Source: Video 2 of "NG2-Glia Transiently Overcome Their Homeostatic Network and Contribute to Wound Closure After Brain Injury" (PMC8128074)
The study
The authors make a small stab wound in the somatosensory cortex of adult mice and use two-photon imaging through a cranial window to follow individual NG2-glia (oligodendrocyte progenitor cells) in the living, anaesthetised animal for up to four weeks.

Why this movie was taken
It follows one cell through repeated imaging sessions as an example of single-cell behaviour after injury. The mice are Sox10iCreERT2 x CAG-eGFP: after tamoxifen, cells of the oligodendrocyte lineage (NG2-glia and oligodendrocytes) express GFP (green). Blood vessels are filled with injected Texas-Red dextran (red) and serve as landmarks to find the same place again. The paper does not say what the small yellow spots are. Single panel; maximum projections of 20 µm depth at 4, 6, 8 and 11 days post-injury (dpi, printed on the frames), so days pass between images. Field about 125 x 84 µm; 20x objective. The caption does not give the wound's size or direction.

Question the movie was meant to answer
What, if anything, does an individual GFP-labelled cell do between 4 and 11 days after injury, judged against the blood vessels?

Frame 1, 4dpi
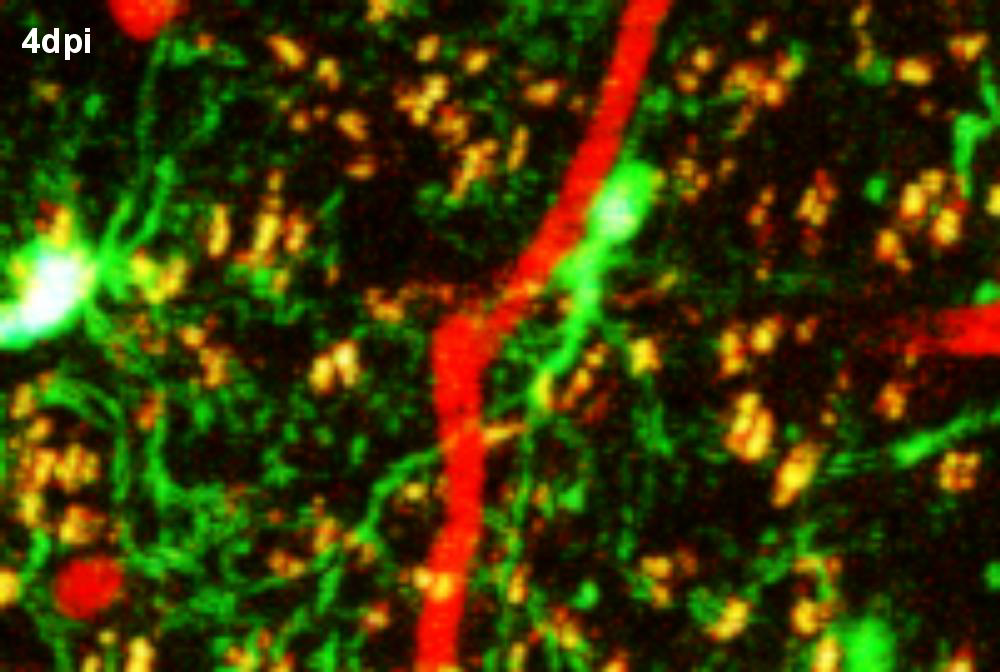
NG2-glia are the adult cortex's resident oligodendrocyte progenitors. In uninjured grey matter they are spaced fairly evenly, each cell probing its own territory with fine, motile processes, dividing slowly and sometimes maturing into oligodendrocytes. A stab wound kills cells and breaches vessels. In other injuries, NG2-glia near the damage become elongated and bipolar as they migrate, whereas more distant ones enlarge and branch (PMC13576928). The experiment asks what a single cell does, using dextran-filled vessels as fixed landmarks.

At 4 dpi, the GFP-labelled cell at the centre has its soma, about 11 by 7 µm, beside a capillary-sized vessel, just above the vessel's bend. The cell is strongly polarised: one stout process leaves the soma and runs for roughly 20 µm before dividing into thinner branches. The process starts beside the vessel, but the vessel bends away, so the branch point lies about 5 µm from its wall; the vessel is therefore not an obvious track for it. The asymmetry fits a progenitor that is reacting or preparing to move, but without a pre-injury image or the wound's direction it could also be its ordinary shape. GFP marks the whole lineage, so identity rests on form. A brighter labelled cell to the left extends several processes, and fine processes fill the tissue between them. The vessel's lumen is continuously filled, so this segment is probably perfused. The small spots signalling in both channels are possibly autofluorescent lipofuscin.

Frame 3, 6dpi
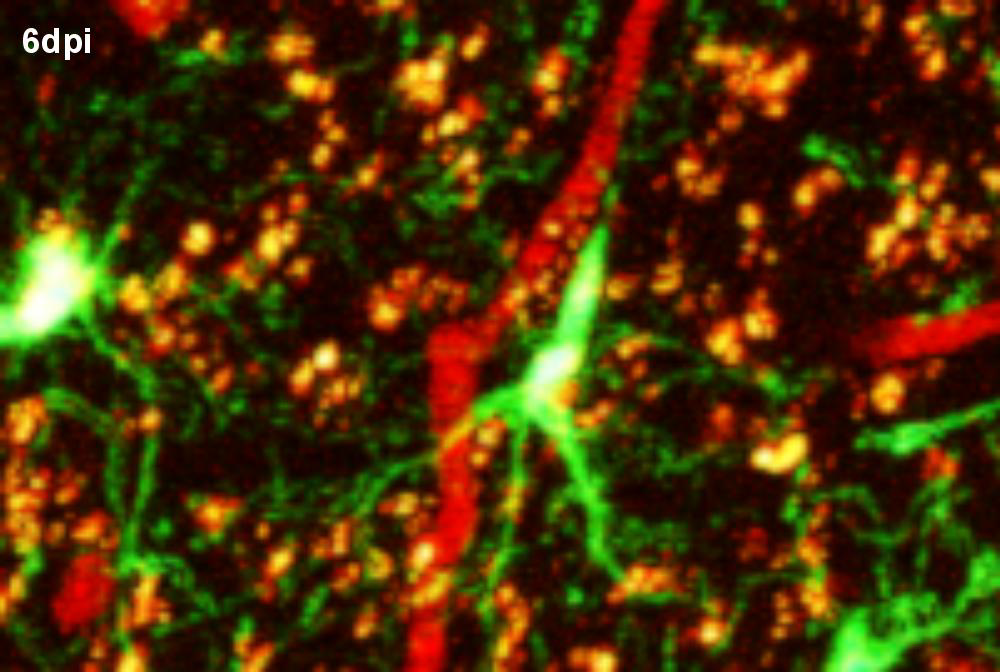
The cell has migrated: its soma has moved about 20 µm along the path of its stout process, past the level of the vessel's bend, while the vessels and the bright neighbour to the left have stayed nearly in place. This makes the 4 dpi polarity more likely a migratory leading process than an ordinary resting shape. The soma now sits at the former branch point, and behind it a tapered tail occupies the former leading process and points back to the vacated site. Two of the branches ahead, including the one crossing the vessel in projection, lie within a micrometre or so of where they ran at 4 dpi, so the cell body advanced through an arbor that stayed put. A third, stout branch leading away from the vessel is new or much thicker, perhaps the next leading process.

This form suggests that the cell holds its forward processes in place and draws nucleus and cytoplasm up to them. In migrating neurons, leading-process tension, actomyosin contraction and dynein do this work (PMC7490296); whether NG2-glia use the same forces is a guess here. Two days between images hide whether it moved steadily or in jumps. With one soma visible, there is no evidence of division here. The soma now lies farther from the vessel wall, so continuous crawling along the vessel is not established, and without the wound's position neither is attraction to injury.

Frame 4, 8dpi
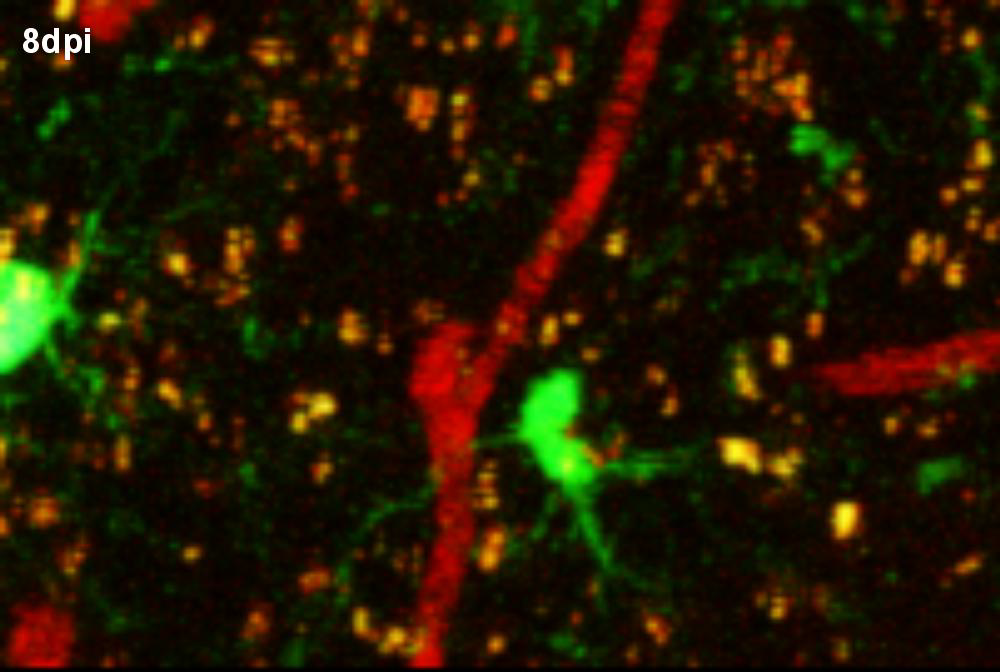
The cell has pulled in its rear and largely stopped advancing. The long tail seen at 6 dpi is gone: the rear end has come forward by more than 10 µm relative to the vessel's bend, while the front has gained only a few micrometres. This is what a migrating cell does when its trailing end catches up with its soma. The tail was as bright as the soma, so the dimmer image cannot explain its loss.

The compact body that remains is bent, about 16 µm long and 7-8 µm wide. Its upper part covers the 6 dpi soma site, and its lower part fills the base of the stout branch that led away from the vessel, so the soma may be turning into that branch. Two slightly bulging ends could instead mean that the cell is dividing, but the whole profile is only modestly larger than the single soma at 4 dpi, and no clear cleft separates the ends. A single bent soma is at least as likely, and an overlapping second cell remains possible; GFP fills the cytoplasm and does not show chromosomes.

Fine processes persist, including the one crossing the vessel and one pointing ahead, so the cell has kept part of its forward arbor. Processes look thinner, but the whole image is dimmer, so their retraction is uncertain.

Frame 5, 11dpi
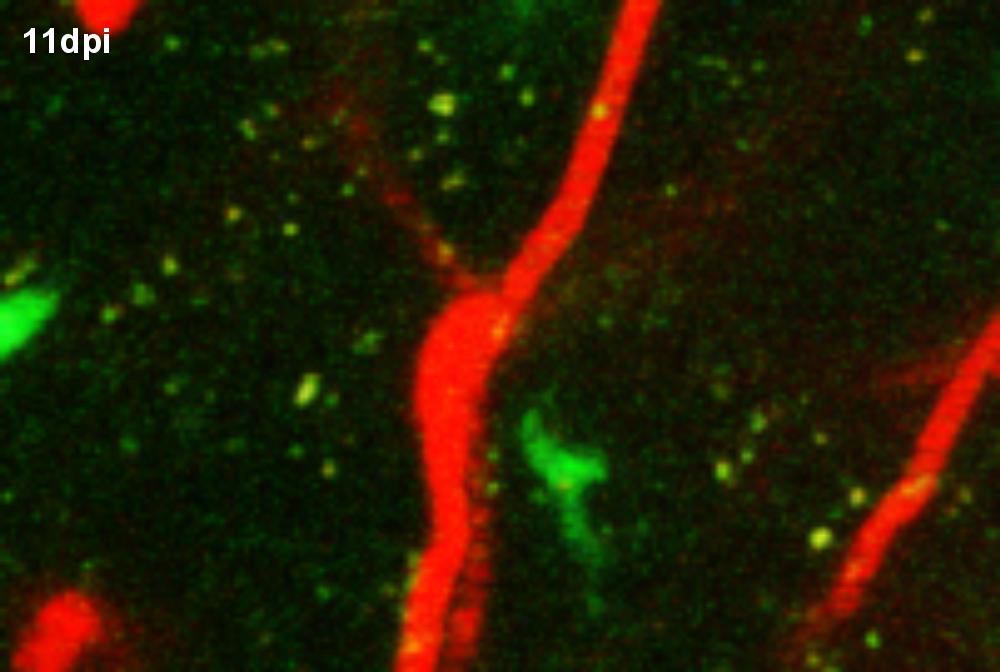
The cell has stayed within several micrometres of its 8 dpi site beside the vessel's bend, so migration has not resumed on any large scale. What is labelled now lies over the lower half of the 8 dpi body, at the base of the branch that led away from the vessel: a small, dim body with a narrow arm reaching back, a short arm pointing away from the vessel, and one tapering process ahead. No second soma has separated, which favours a single bent soma at 8 dpi over a division, although a daughter could have died or left the imaged volume.

The smaller profile probably owes much to what was sampled. Another vessel and a side branch have come into view, the vessel that entered from the far side has almost gone, and the fine processes of every labelled cell have vanished together, including those of the left-hand neighbour, now only partly in view. Loss across the whole field points to a different depth or weaker signal more than to one cell's response. The cell may still be losing its reactive bulk as the injury response subsides, or degenerating; no fragmentation is visible to favour death. The supported sequence is therefore polarity, relocation between 4 and 6 dpi, rear retraction by 8 dpi, then little net movement, with fate unresolved.

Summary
NG2-glia, the cortex's oligodendrocyte progenitors, can migrate, change shape or divide after injury. Here, the central GFP-labelled cell most likely migrated and then largely settled. At 4 dpi its soma lay beside a capillary and extended one stout process that branched farther along, where the vessel bends away. By 6 dpi the soma had moved about 20 µm along that process to the branch point, trailing a tapered tail, while two forward branches stayed where they were. This suggests that the leading process set the route and the cell body was then drawn forward, although the forces were not seen.

By 8 dpi the rear had caught up by more than 10 µm and the tail had gone. The compact body, about 16 by 8 µm, was bent into the base of a stout forward branch, and its centre lay only about 4 µm farther on. A short advance with a bent soma explains this at least as well as division or overlapping cells. At 11 dpi one smaller, dimmer profile remained over the lower half of that body, with no separated second soma. That could mean remodelling, degeneration or, quite likely, incomplete sampling in depth. The left-hand neighbour kept its place relative to nearby vessels.

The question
Partly answered. The cell was polarised and relocated: comparing 4 and 6 dpi shows its soma leaving its site beside the vessel and appearing about 20 µm away, while the vessels moved only a micrometre or two. Local landmarks drift by up to about 5 µm in later sessions, so the first move far exceeds the likely alignment error, whereas the smaller shifts at 8 and 11 dpi are less secure. Cell identity is inferred across two- or three-day gaps, though the path and retained branches support it. Division is not established. In the cell followed as a dividing example in the same study (Supplementary Movie 3), two bright somata lie about 9 µm apart at 6 dpi and about 30 µm apart at 8 dpi; nothing comparable is seen here. Fate, direction relative to the wound and causation by injury remain unanswered.

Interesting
First, two forward branches, one crossing the vessel, nearly coincide at 4 and 6 dpi while the soma moves up to them, and the crossing one is still present, fainter, at 8 dpi. They may be stable anchors for somal translocation. The stout third branch, new or much thicker at 6 dpi, is the one into which the body bends at 8 dpi, so the cell may choose its next direction by thickening one branch. Confidence is moderate for the first idea and low for the second; hourly imaging with sparse multicolour labelling and actomyosin inhibition would test both.

Second, the central cell moved while its left-hand neighbour, and another labelled cell at the far edge of the field, stayed put between 4 and 6 dpi. Nearby lineage cells may therefore respond differently, perhaps because some are more mature: the study's Supplementary Movie 5 is described as showing migrating NG2-glia beside static oligodendrocytes. The difference in movement is fairly secure, the explanation weak, since the neighbour is branched and cut by the image edge; NG2 and CC1 staining after imaging, with the wound mapped, would test it.

Third, the spots signalling in both channels are dense at 4–6 dpi and about five times sparser at 11 dpi. Clearance of autofluorescent debris or lipofuscin-bearing material is possible, but changed depth or acquisition is more likely: new vessel segments appear at the same time, and in Supplementary Movie 3 such spots become more numerous between 4 and 21 dpi. Confidence in clearance is low; depth-matched full stacks, spectral imaging and microglial labelling would distinguish these.

